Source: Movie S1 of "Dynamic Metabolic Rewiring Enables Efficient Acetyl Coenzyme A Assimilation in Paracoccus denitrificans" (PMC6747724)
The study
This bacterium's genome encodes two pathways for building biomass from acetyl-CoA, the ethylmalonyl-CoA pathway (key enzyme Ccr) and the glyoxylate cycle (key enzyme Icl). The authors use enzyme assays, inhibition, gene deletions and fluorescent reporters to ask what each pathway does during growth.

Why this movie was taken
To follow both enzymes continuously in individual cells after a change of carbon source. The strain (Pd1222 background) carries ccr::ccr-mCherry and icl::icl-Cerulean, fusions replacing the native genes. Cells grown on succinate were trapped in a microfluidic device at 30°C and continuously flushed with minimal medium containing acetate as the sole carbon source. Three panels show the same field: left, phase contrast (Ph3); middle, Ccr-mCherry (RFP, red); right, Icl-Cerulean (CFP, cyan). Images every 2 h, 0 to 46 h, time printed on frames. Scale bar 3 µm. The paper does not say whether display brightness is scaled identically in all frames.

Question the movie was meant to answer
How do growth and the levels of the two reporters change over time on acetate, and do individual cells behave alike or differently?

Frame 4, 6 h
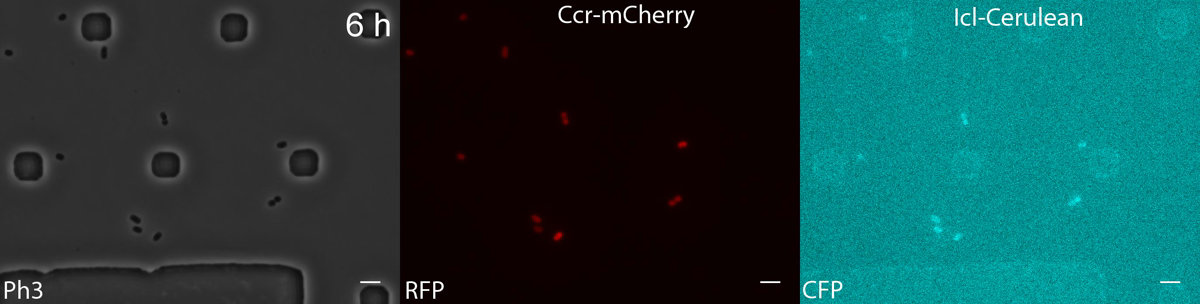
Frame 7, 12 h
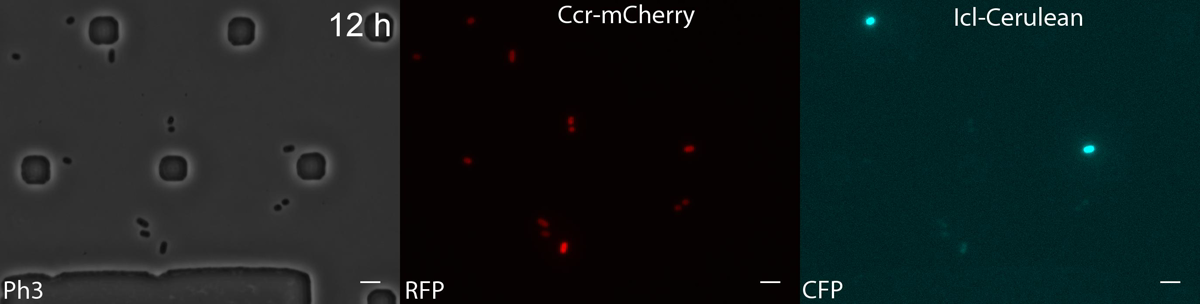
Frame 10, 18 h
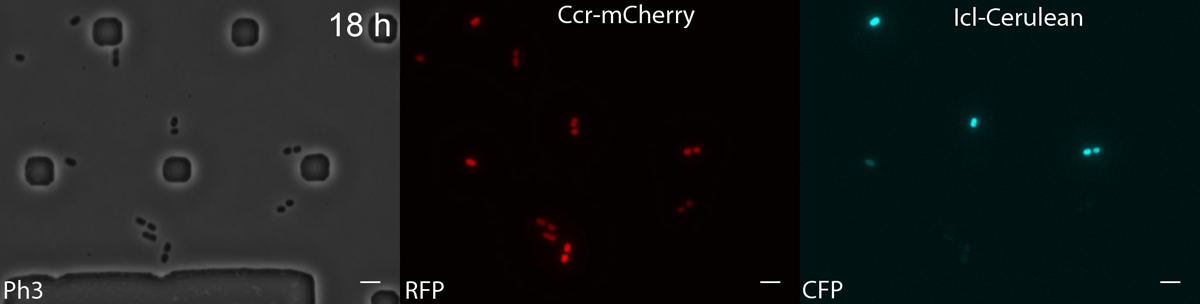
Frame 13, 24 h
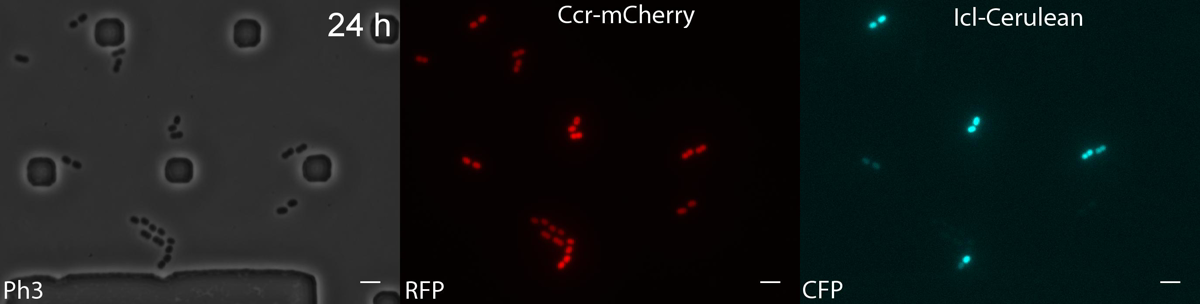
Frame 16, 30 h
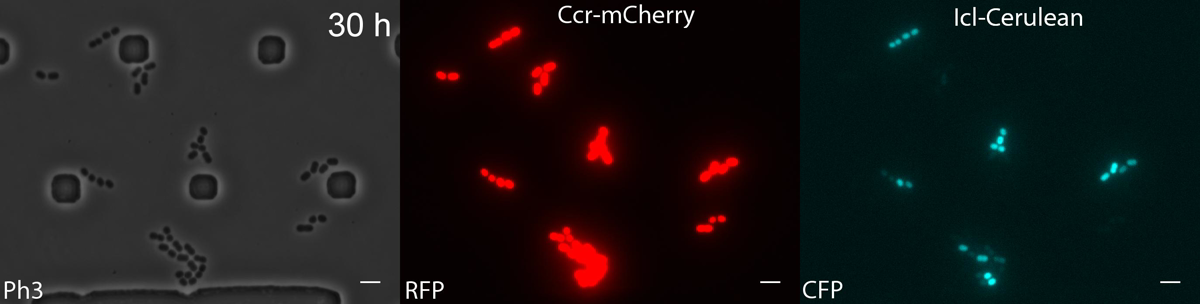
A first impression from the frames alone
Abrupt, stochastic-looking Icl switch that differs between sisters and neighbours. Seen: two cells go from near background to intense Icl between 8 and 10 h while the others stay dark. One central sister is intense by 18 h and the other dark despite similar Ccr and the same surroundings. In the wall lineage one daughter is intense and the other dim at 24 h although both halves were similar at 22 h. Once high, the state usually passes to daughters. Established knowledge cited in the notes: Icl induction needs RamB and an active ethylmalonyl-CoA pathway. Inference: a noisy threshold, perhaps with positive feedback, in a pathway intermediate or regulator. The 2 h interval and shifting display limit how sharp the switch can be shown to be.

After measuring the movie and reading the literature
Sister bacteria can turn on Icl hours apart
After a switch to acetate food, single Paracoccus cells begin making the enzyme Icl many hours apart, and in 3 of 13 sister pairs one sister held about three or more times as much as the other, although most sisters matched.

No test in this movie can show why Icl switches: there is no constitutive reporter, mutant, hysteresis step, stated fixed exposure or second movie. What can be tested is whether cells really differ.

They do. The CFP display is rescaled and clips from 10 h, so I compared cells within frames. At 10 h two of 12 objects are at least 29 times background noise and the other ten are at 2-7. The unsaturated halo shows these two ramping over about 4-6 h, so the apparent jump is partly display.

Sisters usually match: 8 of 13 scored pairs agree within 1.5-fold and two differ 1.6-1.8-fold. Three differ about 3-fold or more: the central founders (8.2x) and two wall pairs (4.3x, 3.0x), each with Ccr within 14% (images 5, 23, 24). The two largest differences arise when onset comes after division; families already bright before dividing stay alike. At 28 h only 10% of log-Icl variance lies within families against 72% when shuffled. Independent onset followed by inheritance fits this. Sister size is a live alternative in the central pair.

Positive feedback is neither needed nor excluded. In two of four bright lineages total Icl is nearly flat for about 10 h while cell area doubles, so the protein dilutes. In the other two it rises at 26-30 h, which goes against a general pulse. All this assumes a stable display scale, which background suggests but cannot prove.

'Despite similar Ccr' holds for the divergent sisters but not for the field, where brighter Ccr goes with brighter Icl (rho 0.47-0.79 at 16-32 h).

For mechanism, a later study of this strain proposes that methylmalyl-CoA, made by the ethylmalonyl-CoA pathway, converts RamB from a repressing tetramer to an activating dimer. Noise in that step is a plausible, untested cause.

The source paper states that some cells switch earlier and all switch in the end, plots the spread in Fig. 7, two clusters in Fig. S6, and a stalled, two-step bulk rise in Fig. S5. It does not compare sisters. Split responses to carbon shifts and lineage-clustered expression are known in E. coli. What remains is small: sister divergence at matched Ccr in this strain, 3 of 13 pairs. Minute-scale, fixed-exposure imaging with a constitutive reporter would settle it.

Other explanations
1. Display rescaling or saturation makes the differences: under 3%. They exist within single frames and in unsaturated cells. Rescaling does exaggerate the suddenness between 8 and 12 h.

2. Positive feedback or bistable memory (first reader): about 20%. For: near two-state at 14-18 h; right-pillar and central-upper lineages keep making Icl (2 of 4). Against: production is flat for 10 h in 2 of 4 lineages (upper, left), so the on state is not generally self-sustained; the distribution is broad by 26-32 h. Decisive hysteresis test absent.

3. Bursts of icl transcription without a regulator threshold: about 20%, overlapping the best explanation. For: left-pillar rise, 10 h plateau, second rise; upper-pillar plateau. Against: continued production in 2 of 4 lineages.

4. Deterministic size or pole-age difference: about 10%. In the central pair the switching sister was larger (area 42 vs 33 at 14 h), 1 case; not tested elsewhere.

5. Local flow or nutrients: under 5%; adjacent sisters differ.

6. General expression noise or cell health: about 5%. Ccr matches within 14% in the 3 divergent pairs, but there is no constitutive reporter.

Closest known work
PMC6747724 (source, opened): same data; reports staggered switching and plots the spread and the two clusters. Left as new: sister pairs diverging at matched Ccr (3 of 13), and single-lineage ramps and plateaus.

PMC10370305 (passages opened): same strain and switch, RamB and methylmalyl-CoA mechanism, bulk; a search for single-cell, heterogeneity, bimodal, bistable or threshold terms found no single-cell result.

PMC4299493 (passages opened): E. coli glucose-to-acetate shift splits into growing and non-growing cells. Same kind of split; here Icl-dim cells grow and all switch later.

PMC8534289 (passages opened): XylR availability sets stochastic switching and lag in E. coli; unequal partition suggested. Different circuit.

PMC10359894 (passages opened): mar promoter activity clusters in sub-lineages; same lineage pattern, different promoter.

PMC7738171 (abstract only): bimodal lac lags.

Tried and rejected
My first draft leaned on one diluting lineage (upper-pillar). Scoring all 4 traceable bright lineages gave 2 flat and 2 rising, so the pulse claim was narrowed. Pillar tracking failed after about 28 h, so 32 h box sums in a check were dropped; several a check boxes contain pillar pixels, so single-cell values were used. Noise units at 16 h and later are limited by 8-bit rounding. Growth 10-30 h: Icl-bright upper and central 3.3-3.6x, dim lower-right and far-left 2.5x, mostly dim wall 3.7x; too few for a growth claim. Right-pillar dimness at 36 h not used because the display changes at 34-36 h. Mid-colony wall pairs with uncertain identity and all-dark pairs were left out of the 13. Part of the dim central and wall sisters' signal is halo from the neighbour.

